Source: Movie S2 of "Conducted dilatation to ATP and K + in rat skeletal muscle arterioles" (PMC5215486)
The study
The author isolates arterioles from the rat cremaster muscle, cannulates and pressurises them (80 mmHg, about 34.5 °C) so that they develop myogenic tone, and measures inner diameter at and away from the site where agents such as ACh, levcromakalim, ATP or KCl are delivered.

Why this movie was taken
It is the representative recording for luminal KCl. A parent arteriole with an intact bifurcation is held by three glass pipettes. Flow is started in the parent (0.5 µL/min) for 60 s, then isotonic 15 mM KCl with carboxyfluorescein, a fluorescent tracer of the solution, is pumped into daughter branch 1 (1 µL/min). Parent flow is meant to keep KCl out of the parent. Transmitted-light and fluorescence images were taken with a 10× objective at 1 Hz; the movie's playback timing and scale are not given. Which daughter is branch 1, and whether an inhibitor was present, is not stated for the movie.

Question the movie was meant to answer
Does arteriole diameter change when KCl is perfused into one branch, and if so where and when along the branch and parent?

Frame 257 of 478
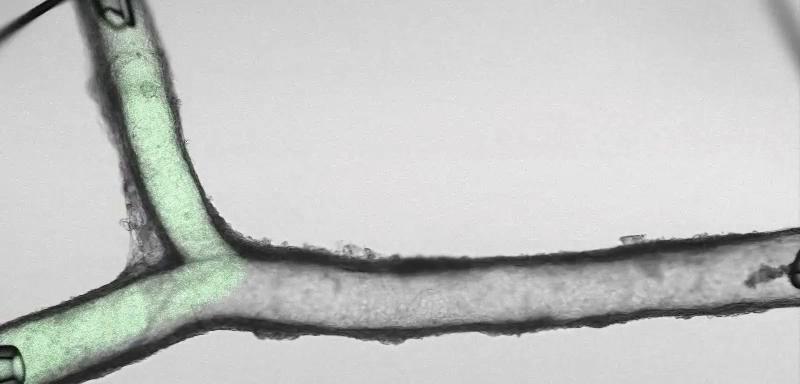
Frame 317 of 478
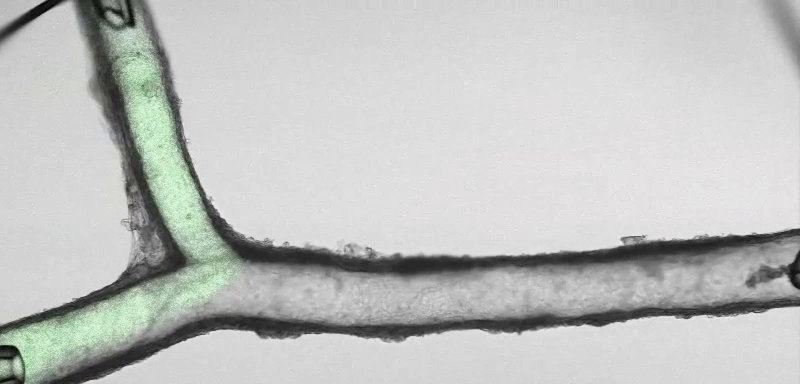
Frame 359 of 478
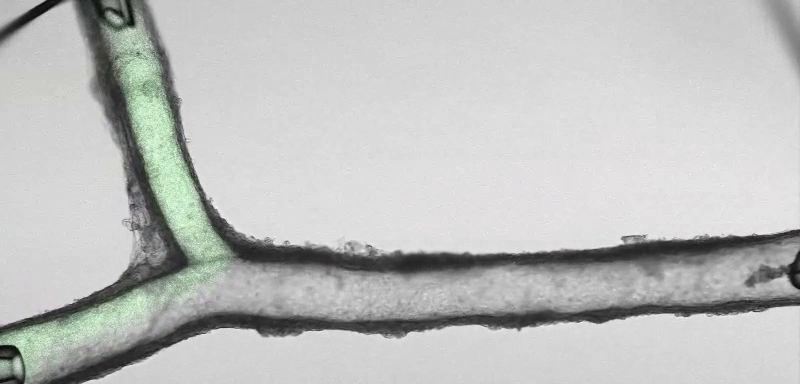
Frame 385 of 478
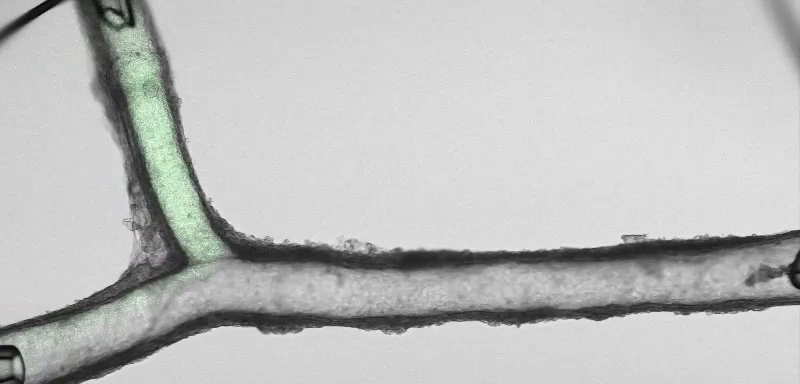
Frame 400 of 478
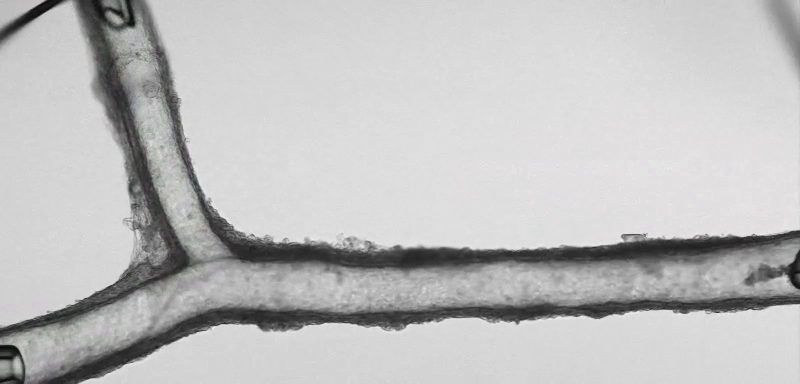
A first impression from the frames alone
Tone starts to return while branch 1 is still full of KCl tracer. Seen: all arms begin to narrow near frame 287, before the outflow stream visibly thins (about frames 300-312), with tracer in branch 1 undimmed; loss of tracer comes about 100 frames later. Inference: luminal K+ may not be the only support for the dilation. The K+ response could be fading, the infusion could have been turned down so that shear or pressure fell first, or K+ could be leaving through the wall faster than the dye. If infusion flow is the missing factor, part of the remote dilation attributed to K+ would be flow-dependent.

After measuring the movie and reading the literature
Arteriole renarrows before the potassium tracer leaves
In one recording, a small muscle artery widened by potassium starts to narrow again in all three arms about 15 seconds before the outflowing dye stream thins and nearly two minutes before the dye leaves the fed branch, for a reason the movie cannot show.

No test of cause could be run: there is no pump log, no potassium measurement and no second potassium movie. What follows is one vessel.

The first reader saw tone begin to return while the potassium-fed branch was still full of dye. That is correct. All 11 measured sites turn to faster narrowing at frames 282-287.5. The fluorescent stream leaving through branch 2 keeps its width until about frame 297, then thins, breaking near 299-303. Dye in branch 1 stays near plateau, with a slight sag in the published curve, until about 393. Narrowing therefore leads stream thinning by about 13-20 frames and dye loss by about 110. Its first phase is three to five times faster than the drift before infusion; its middle phase is only about twice as fast. Drift of the pipettes, saturation and a single dim frame do not explain it.

By frame 390 branch 1 had lost 43-50% of its dilation and the parent 58-72%. Potassium was probably still supporting branch 1. All 3 of its sites narrow faster within a few frames of their own late dye loss, a change much clearer than in six earlier placebo windows. Other results count against a simple link. Branch 2 lost most of its dye 20 frames before it sped up, 4 of 5 parent sites sped up before branch 1 cleared, the fifth slowed, and a short washout at frames 368-371 had no consistent effect.

What started the first phase is not settled. The later frames show infusion dying away: thinning, entry of parent fluid into branch 1, return of dye, final washout. I think the author most likely began winding down infusion near frame 285. Against this, branch 1's share of outflow is flat at the onset and the stream edge does not broaden clearly until about 318; only a modest, equal slowing of both pumps fits. The close rival is a fading potassium response; porcine coronary arterioles have transient and sustained parts.

The suggestion that some remote dilation is flow-dependent is poorly supported: the paper reports no diameter change at these flows and no effect of L-NAME.

Fig 7b already plots this time course; Figs 3, 5, 6 and 8 add nothing on its timing. The text read does not discuss it. The finding is real, already printed as a curve, and most likely ordinary.

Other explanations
1. K+ response fades while KCl is still perfused (about 35%). For: stream and branch 1 tracer unchanged at onset; all arms turn together; the parent loses a larger share. Porcine coronary arterioles have transient and sustained parts of K+ dilation. Against: there, with Kir working, dilation held for 2-5 min; only one vessel here; pump state unknown.

2. Shear or NO dilation lost when flow falls (about 5%). Against: flow at 0.5 and 1 uL/min did not change diameter (Fig 5) and L-NAME did not alter the KCl pattern; stream shape unchanged at onset. For: no flow-only run exists for this vessel.

3. K+ leaves through the wall faster than dye (about 5% as cause of the break; may add later). For: the author expects dilution by diffusion through the wall. Against: at the stated rate the lumen refills in under a second (inference), and a constant leak gives no sharp break.

4. Pressure, bath, temperature or continuing tone development (about 10%). For: all arms break together; tone drifted before infusion; the 310-360 slope is only about twice that drift. Against: the 286-303 slope is 3-5 times drift; pumping adds under 0.1 mmHg by the Methods. A manual change is not excluded.

5. Tracking or display artefact: rejected.

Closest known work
Nearest: PMC5215486 (source, opened). Same recording plotted in Fig 7b. What is left as new is only the measured order: narrowing about 15 frames before the stream thins.

PMC11941845 (opened at passages): K+ dilation of isolated porcine coronary arterioles has an abrupt transient Na+/K+-ATPase part and a sustained Kir2.1 part. Same: parts of different duration. Differs: K+ outside the vessel, no infusion or bifurcation, sustained when Kir is intact.

PMC5177964 (opened at passages): flow raises Kir2.1 current by restoring [K+] at the membrane. Same: slowed flow could weaken K+ action without dimming the bulk solution. Differs: cultured cells, inward current, no vessels.

PMC4221422 (opened at passages): raised K+ dilates pressurised rat mesenteric arteries variably, greatly reduced by Ba2+ plus ouabain. The parts read do not address fading.

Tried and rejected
Frame duplication, pipette drift, saturation and the dim frame 284 as causes. Branch 1 flow falling alone before narrowing: stream fraction, lower-edge tracer and plume reach are unchanged until about 297-300. My earlier claim that branch 2 speeds up when it loses its own tracer: dropped, its tracer was already below half at 356-366 and its breaks come at 380-387.5. KCl having no remaining effect: disfavoured for branch 1 only. Response to the short washout at 368-371: no consistent effect across sites. True flow ratio from stream width: not relied on, it assumes a flat vertical interface. Movie S1 as a replicate: wrong experiment; diameters there rise and recover at 4 of 4 positions (after a first script failed).

